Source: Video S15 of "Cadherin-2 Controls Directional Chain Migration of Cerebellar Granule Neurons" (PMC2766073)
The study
The authors film granule cells in the cerebellum of living, anaesthetised zebrafish embryos by confocal time-lapse, and test what the adhesion molecule Cadherin-2 does in their migration.

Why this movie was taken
It follows a small patch of a Cadherin-2 reporter in a granule cell of an otherwise wild-type gata1:GFP embryo. GFP (green) fills granule cells. The reporter, Cdh2ΔEC2-4ΔC-dEosFP, is made after heat shock; it lacks ectodomains 2-4 and the cytoplasmic tail. Its fluorescent tag is green until converted to red by 405 nm light, here focused on a small region of the cell membrane. Red therefore marks reporter converted at that spot; unconverted reporter cannot be told from GFP by colour. Single panel, with arrowheads added by the authors: white, the converted cluster; yellow, a neurite according to the video caption (the matching figure legend says the cell's trailing edge). Printed clock, 0 to 40 min; no scale bar. The direction of the midbrain-hindbrain boundary is not labelled in the frames seen.

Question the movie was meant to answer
Does the converted reporter change position within the cell over time, and if so, where and by what route?

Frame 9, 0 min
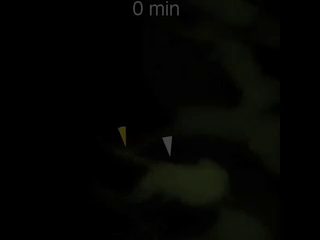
A cerebellar granule neuron is being filmed in its living tissue, beside other GFP-filled cells. In zebrafish, these neurons are born at the rhombic lip and migrate out through the cerebellum, so they must grip their neighbours and let go again as the soma advances. Classical cadherins such as Cadherin-2 provide such grip: their ectodomains bind cadherins on adjoining cells, while their tails connect through catenins to actin. The reporter keeps the membrane anchor and part of the ectodomain but has no tail, so it cannot bind catenins itself. Any directed movement would probably depend on association with intact Cadherin-2, membrane flow or vesicle traffic. Converting one membrane spot works as a pulse-chase, separating molecules already there from those made or delivered later.

At the start, the neuron is polarised: a plump, rounded soma tapers at one end into a thin neurite (yellow arrowhead) and a shorter, blunter process. The authors place the converted cluster at the soma's margin, between its bulk and the neurite base (white arrowhead), but this frame is too dim to resolve a distinct red patch. One frame cannot show whether the cell is migrating or which end leads, so this position is simply the baseline.

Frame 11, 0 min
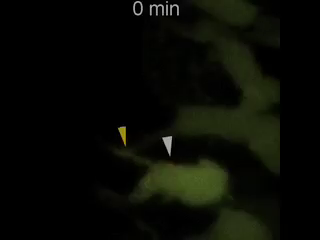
The neuron has not changed, because the clock still reads 0 min and the whole picture, arrowheads included, is simply fading in, so the stronger GFP signal does not mean more expression. The converted reporter can now be made out, which the first frame was too dim to show: it forms a short, thin patch along the soma's edge, on the side from which the thin neurite leaves. None is evident in the neurite or around the rest of the soma.

This confined patch is the starting point for the chase. A membrane protein free to diffuse would probably spread over a soma this small within minutes, thinning the patch in all directions. If the patch instead stays compact, the reporter is probably held in a cluster, perhaps through its remaining ectodomains, since it cannot bind catenins itself. Its position should be judged against the neurite base and soma, as the cell itself may move.

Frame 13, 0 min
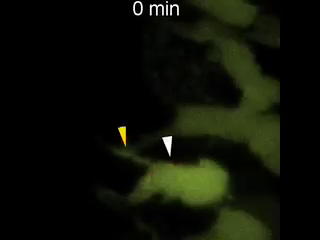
The neuron is still at its starting state: the clock stays at 0 min and the brightening is the end of the fade-in, so nothing has moved. The fuller exposure does correct the earlier note that converted reporter was confined to one short patch. The brightest part still lies at the marked spot on the soma's edge, but a dimmer stretch seems to continue along that edge, away from the neurite. A separate faint speck sits at the tapering end of the soma, between the thin neurite's base and the blunter process.

That faint signal could be reporter converted by scattered 405 nm light, reporter that spread between conversion and the first image, or simply background in the converted channel; one time point cannot separate these. It matters for the chase, because converted reporter seen later near the neurite base will suggest redistribution only if it clearly exceeds this baseline, ideally while the original patch weakens or shifts.

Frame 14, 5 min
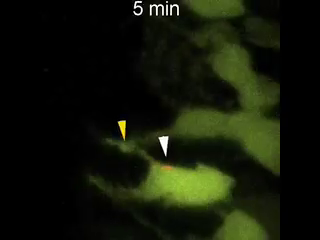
The neuron's converted reporter is staying together as a cluster rather than spreading. After 5 min it is still one compact patch at the soma's edge, now sharper, roughly a quarter of the soma's length back from the process-facing end. The patch lies slightly closer to that end than at 0 min, but the dim starting image and a small shared shift of the soma make this too little to call transport. The dimmer stretch along the edge and the faint speck near the neurite base are no longer evident, so neither looks like a stable second pool. The patch's stronger signal may reflect focus or display level and does not show that reporter was added.

Compactness weakens the case for free diffusion, but what restrains the reporter is unclear. In cancer-cell junctions, tailless E-cadherin diffused as fast as a form that also lacked the EC1 contact domain (PMC4728362), so the remaining ectodomain may not be enough by itself. Intact Cadherin-2, the cortex under the membrane, or packing in vesicles are possible holders.

The cell is remodelling too: the blunter process looks longer and thinner, the cleft between the processes is deeper, and the neurite has a small swelling. A faint continuation beyond that process was already present at 0 min, so part of its lengthening may be a change of focus.

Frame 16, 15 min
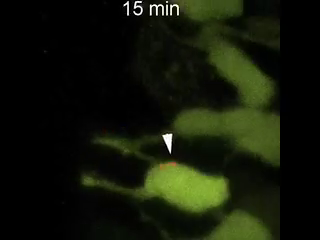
The neuron is reshaping faster than its converted reporter is moving. Through 10 min the soma still tapers into its processes; by 15 min that end has rounded up, leaving two sharply distinct processes that reach slightly farther than at 5 min. The soma's two ends lie where they did at 5 min, yet its widest part is now closer to the processes. Probably the nucleus, which fills most of a granule cell soma, and the surrounding cytoplasm have shifted that way inside an almost unchanged outline. The cell's sideways displacement at 10 min is not migration, because its neighbours shift with it and return by 15 min.

The reporter stays on the same soma edge but is less compact: a brighter piece sits on the crest, with a dimmer piece on its neurite side, hinted at by 10 min. The cluster may be stretching or splitting as the membrane bends, or the curved edge may cross the focal plane unevenly. Taken together, the two pieces are still between a quarter and a third of the soma's length back from the process-facing end, about where the single patch was. This favours restrained reporter over free diffusion, but shows no relocation yet.

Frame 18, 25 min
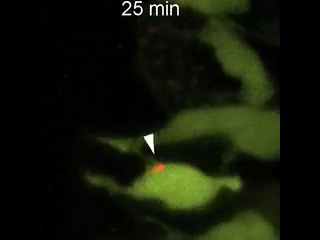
The neuron's converted reporter has regathered into one compact cluster and is being carried along with the advancing soma. The two pieces seen at 15 min form a single patch by 20 min, so lasting splitting now looks unlikely. From 15 to 25 min the soma's bulk slides toward its two processes by about a tenth of its length, at a fairly even pace, and the cluster goes with it. The cluster therefore comes close to the base of the thin neurite, yet it is still roughly a quarter of the soma's length behind the process-facing end. Most of this travel is shared with the cell, and relocation within the soma is not yet clear.

The converted signal has also become larger and roughly three times stronger since 15 min, while GFP in the soma has not risen. If conversion happened only once, new converted reporter cannot have been made, so more of the patch has probably come into the focal plane or gathered there.

The soma has tapered again toward the longer process, while its opposite end has narrowed into a stalk with a knob, already present at 20 min. The knob reaches outward as the soma shifts the other way, so it is probably an extending protrusion rather than a tail simply left behind. A faint speck in the neurite's swelling is too weak to count as delivered reporter.

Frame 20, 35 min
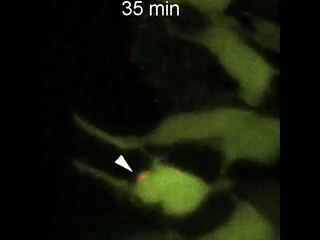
The neuron's converted reporter has now moved relative to the soma itself, the clearest relocation so far. The main step falls between 25 and 30 min, when the cluster passes the base of the thin strand; by 35 min it is only about a tenth of the soma's length from the process-facing end, between the two processes. That end stays almost in place while the opposite end draws in, so cell displacement alone cannot explain the step, although reshaping may contribute. A notch in the soma's other flank by 35 min sets off a small lobe carrying the cluster from a rounder bulk, which probably holds the nucleus. In cultured granule neurons the base of the leading process dilates and the Golgi enters it before the nucleus advances (PMC4289176); this lobe could be a similar dilation, but no organelle is labelled here.

The cluster is less coherent than at 25 min: it is fainter with a weak smear back along the edge at 30 min, and has two parts at 35 min. A small separate patch farther back suggests that some reporter stayed behind. Staying along the edge fits transport in or just under the membrane, by cortical flow or by partnering intact Cadherin-2.

The knobbed protrusion has shrunk to a faint trace, by retracting or leaving focus. The thin neurite now looks plainly continuous with the neighbouring cell, a link only hinted at from the start, and joins this neuron by a faint strand, so which cell owns it is uncertain.

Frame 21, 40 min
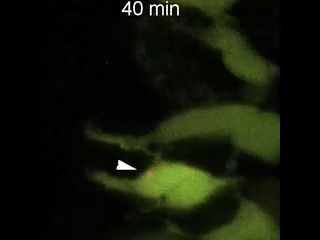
The neuron ends the chase with its converted reporter still at the soma end that faces the processes, but the cluster has stopped advancing. The two-part patch has shrunk to one small spot where the soma narrows into the longer process, slightly closer to the strand than at 35 min, and the patch farther back is gone. The converted signal is only about a fifth of what it was at 25 min; bleaching, focus or dispersal could explain the loss. The spot sits just inside the outline, but no deeper than the cluster did at 25 min, so it gives no particular sign of endocytosis.

The soma has become spindle-shaped, tapering into the process and into a stalk at the opposite end. That stalk's return makes true retraction at 35 min doubtful; it had probably left focus. The soma and the spot shift back slightly together, and the neighbours move partly with them, so this is not a clear reversal of migration.

Over 40 min the reporter therefore rode with the soma on its flank until 25 min, then stepped closer to the process-facing end, mainly between 25 and 30 min, and stayed there. That fits transport in or beneath the membrane on top of soma movement, though the mechanism remains unseen.

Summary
Granule neurons move through the zebrafish cerebellum while gripping neighbours through cadherins, whose tails normally couple to actin through catenins. This reporter has no tail, so directed movement would probably need intact Cadherin-2, membrane flow or vesicles.

At 0 min the neuron holds converted reporter mainly in a short patch on the soma's flank, with faint signal elsewhere. By 15 min the soma's process-facing end has rounded up and its widest part lies nearer the processes; the patch, still on the flank, appears in two pieces. They rejoin by 20 min. From 15 to 25 min the soma slides toward the processes by about a tenth of its length and carries the cluster with it, while the converted signal grows roughly threefold. Between 25 and 30 min the cluster moves ahead of the soma, passing the thin strand's base. By 35 min it lies on a small lobe between the processes, with another patch left farther back. At 40 min only a small spot remains near that end, and the soma is spindle-shaped. The patch never spreads evenly over the soma, which argues against free diffusion, but what restrains or carries it is unseen.

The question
Yes, in this one cell, though the route is seen in a single plane. Measured along the soma, the converted reporter sits roughly a quarter to a third of the way back from the process-facing end until 25 min. It then steps to about a tenth by 35 min and is still close to that end at 40 min. The earlier travel is mostly shared with the soma; the 25 to 30 min step is the evidence for movement within the cell, although reshaping contributes. It follows the soma's edge, fitting travel in or just beneath the membrane. The converted signal's large rise and fall means that focus, or loss of part of the pool, cannot be excluded. The soma slides toward the process-facing end before the step, which hints that this end leads; in the paper's Video S14, a related reporter is also bright at the process side of an advancing cell. Without a labelled migration direction, and with conflicting legends, I cannot firmly call it the front.

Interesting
1. The soma slides first, carrying the cluster, and the cluster then moves ahead while the process-facing end stays still and the opposite end draws in. Forward cortical flow into a dilated front lobe could do this; in cultured granule neurons myosin II drives the Golgi forward before the nucleus (PMC4289176). Confidence is low from one cell; label nuclei and actin, track many cells, and inhibit myosin II.

2. The soma grows a knobbed stalk opposite its processes by 20 to 25 min; it fades by 35 min and is visible again at 40 min. The neuron may be becoming bipolar or probing for contacts. I am fairly sure of the stalk, unsure of its role; deeper z-stacks with a membrane label would show whether it retracts or leaves focus.

3. The thin neurite appears continuous with the neighbouring cell, faintly from the start and plainly from 30 min, and joins this soma by a faint strand. The cluster passes near that possible contact, where cadherin binding might steer it. Confidence is low; label single cells in different colours, then cut the strand by laser and follow the reporter.

